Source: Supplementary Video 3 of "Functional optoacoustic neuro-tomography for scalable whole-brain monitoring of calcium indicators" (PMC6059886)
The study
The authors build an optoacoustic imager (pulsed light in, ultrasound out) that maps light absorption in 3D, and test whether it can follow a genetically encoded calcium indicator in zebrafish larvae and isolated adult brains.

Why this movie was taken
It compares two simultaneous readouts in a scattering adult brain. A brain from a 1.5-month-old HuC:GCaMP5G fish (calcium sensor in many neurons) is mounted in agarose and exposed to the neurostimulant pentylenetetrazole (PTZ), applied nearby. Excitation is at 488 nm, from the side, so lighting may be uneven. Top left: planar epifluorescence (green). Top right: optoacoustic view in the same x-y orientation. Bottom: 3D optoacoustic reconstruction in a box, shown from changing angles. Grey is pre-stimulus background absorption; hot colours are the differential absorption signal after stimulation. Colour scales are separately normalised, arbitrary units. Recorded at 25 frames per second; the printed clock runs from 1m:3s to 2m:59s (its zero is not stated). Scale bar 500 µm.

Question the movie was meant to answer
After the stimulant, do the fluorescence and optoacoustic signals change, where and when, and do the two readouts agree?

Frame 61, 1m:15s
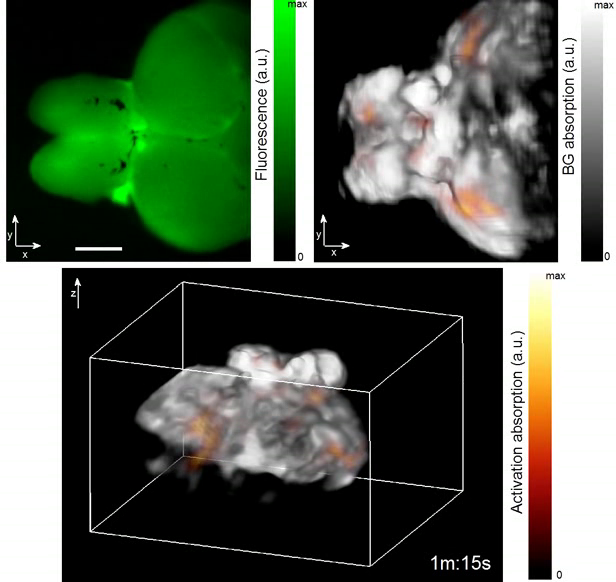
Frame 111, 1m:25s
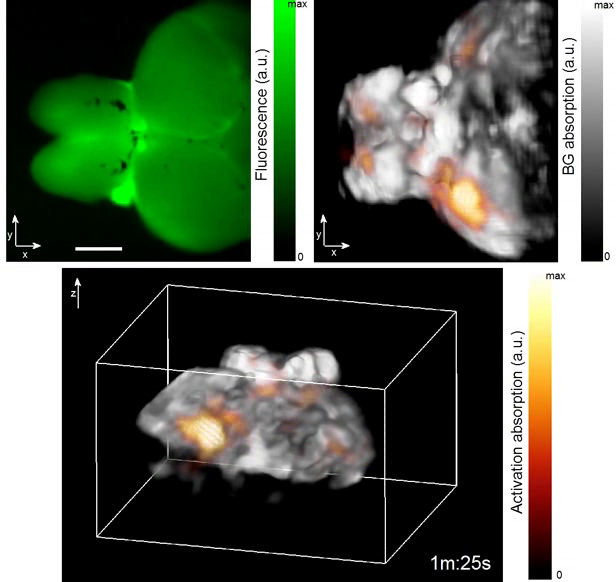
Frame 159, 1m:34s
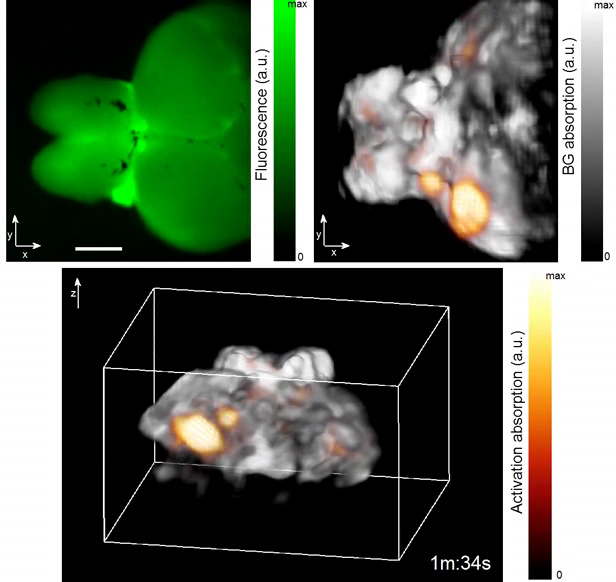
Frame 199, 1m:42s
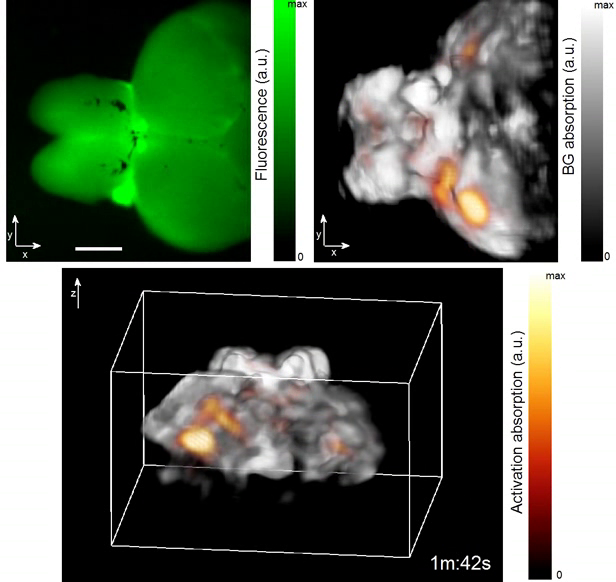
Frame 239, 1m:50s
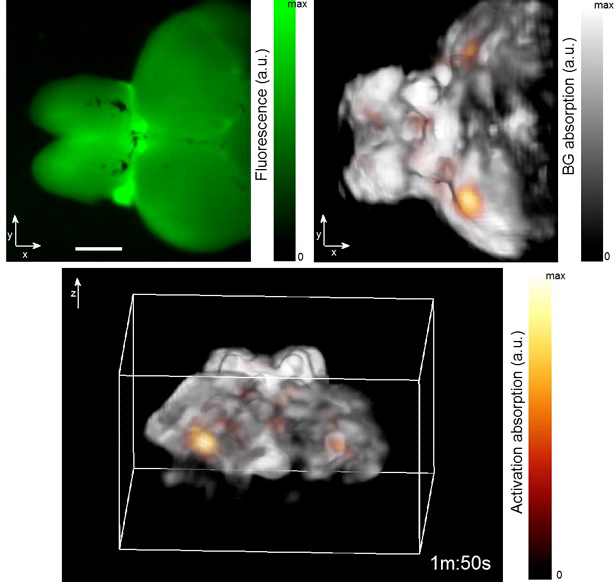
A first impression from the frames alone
The two dominant foci are near mirror images across the midline, with a third group on the midline. Seen: from about 1m:19s the focus in each lobe projects at nearly the same distance along the brain and from the midline cleft. In the rotating volume both sit at similar depth. The midline group lies between them, somewhat rostral. The notes treat these as scattered local groups. Inference: PTZ may act on one bilateral deep nucleus pair plus a midline partner, such as torus semicircularis, tegmentum or hypothalamic inferior lobes, with the two halves active to different degrees. The cells' identity is not shown. A symmetric detection or light-fluence hotspot could mimic the geometry.

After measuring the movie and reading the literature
Two deep spots roughly mirrored across the midline
In one isolated adult zebrafish brain given a seizure drug, the two strongest deep optoacoustic spots sit at matching depth and length positions in the left and right midbrain, but at unequal distances from the midline, and the so-called midline spot lies off to one side.

The nucleus reading needs an atlas, a moved sample, more brains and a second deep readout. None can be run from these files, so the cause and the identity of the tissue are untested. What can be tested is geometry: one pair of foci, one brain, one movie.

An isolated adult brain was exposed to a convulsant. The first reader saw two dominant foci as mirror images with a third group on the midline, and suggested a paired deep nucleus.

The geometry is partly there. The two lobe foci match along the brain within about 34-49 um in the top view (OA-silhouette axis), and the heat map mirrors best with 0-22 um of lengthwise slip in four of four separate windows. Triangulating the rotating volume with a camera fitted to the drawn box puts them within about 19-67 um in depth and 43-123 um in length.

Sideways they do not match. The mismatch is 127-201 um after frame 84 and 375 um before frame 60 on the optoacoustic axis, and larger on the fluorescence-like axis, against a resolution of about 65-75 um. The map's best mirror axis lies 6-18 px from the anatomical one. Among eight peaks, four have a partner within 200 um at the anatomical axis, with permutation p about 0.03 there but 0.32 at the axis that suits the lobe pair best. "Roughly bilateral" is as far as this goes. The third group is not midline: it lies 108-180 um to one side.

Both lobes are active early; later one fades while the other persists. The apparent opposition is not significant (p = 0.17) and reverses before frame 200, so I do not claim independence.

The likeliest account is ordinary: homologous tissue in a symmetric brain responding unevenly to a bath-applied drug, as the authors propose for uneven signal in another brain. Symmetric anatomy or lighting, an injection step whose recording was cut, and chance pairing all remain open. A detector hotspot is less likely, since the published field of view is much wider than the separation of the foci.

It does not repeat in the material available: the other movies are larval, and the one other adult brain in print has rim bands and a near-midline spot instead.

The paper displays these foci and plots volumes in both lobes and near the midline, without discussing symmetry. Bilateral, brain-wide PTZ responses are already known in larvae (nearest independent paper PMC5465210). What is left is a measurement of one brain's pattern.

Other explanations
1) Symmetric light delivery, GCaMP density or background anatomy shaping where a diffuse change is visible, about 18%. For: background mirror r = 0.44; lateral lighting, acknowledged as uneven; both foci near the box centre along the brain. Against: illumination from one side should not itself be symmetric; early-to-late change differs between lobes. A pure detector hotspot is less likely: the FONT2 field is about 210 mm3, roughly 7 mm across if spherical, and both foci lie within about 0.9 mm of the box centre; assuming the box is centred on the array, sensitivity should peak centrally, not in two lateral spots.
2) Injection-linked step (brain shift, light or pressure change) leaving differential signal on symmetric anatomy, about 12%. For: injection phase removed because of artefacts; fluorescence baselines offset and the cyan OA trace already about 4-5 when recording resumes. The pre/post displacement cannot be measured here. Against: several-fold later changes in the lower focus with fluorescence drift <=0.15 px during the movie.
3) Chance pairing among about 8 scattered peaks, about 15%. For: permutation p = 0.03-0.32 depending on axis; single-pair chance 4-15%. Against: zero slip in 4 of 4 windows and matching depth; these windows are not independent since the foci persist.
4) Tight coupling between the halves: not supported, fast r = 0.10; noise could also lower this.

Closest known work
Nearest: PMC6059886 (opened; source): same data, both foci displayed and their traces plotted. Left as new: only the measured geometry (near-equal depth and length position, unequal lateral position, off-midline third group).
PMC5465210 (passages opened): PTZ in GCaMP6s larvae, left and right hemispheres analysed; highly correlated whole-brain activity at high dose. Same: bilateral PTZ response. Differs: larva, fluorescence.
PMC6424556 (passages opened): PTZ larvae, generalised activation of all major regions. Differs: larva.
PMC9139036 (passages opened): larval light-sheet; most prominent PTZ peaks in thalamus, tectum, cerebellum, medial tegmentum, interpeduncular nucleus. Differs: larva.
PMC7829467 (passages opened): larval PTZ activity map including tectum, pretectum, hypothalamus. Differs: larva.
PMC6491858 (passages opened): isolated mouse brain, intracortical PTZ, optoacoustic calcium imaging with negative controls. Same method; different species and focal injection.
PMC11936448 (not opened, listing only): adult zebrafish c-fos mapping, not PTZ.

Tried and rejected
My earlier claim that the lobes are independent or opposite is withdrawn: slow r = -0.55 has circular-shift p = 0.17 and is +0.43 before frame 200. Red-minus-blue falls again in white-hot pixels, so traces and centroids of checks were biased; redone with filled blobs and a monotone index. The zero-slip result of a check had 10 px steps and overlapping windows; redone at 2 px in 4 separate windows. The crude 3D chance figure of 1-4% assumed a made-up lobe box and is not used. Single-frame camera fits failed; joint fit succeeded. Frontal silhouette midplane was unstable, so lateral 3D symmetry is only a range. A midline third group was rejected. Literature searches found no adult PTZ map.

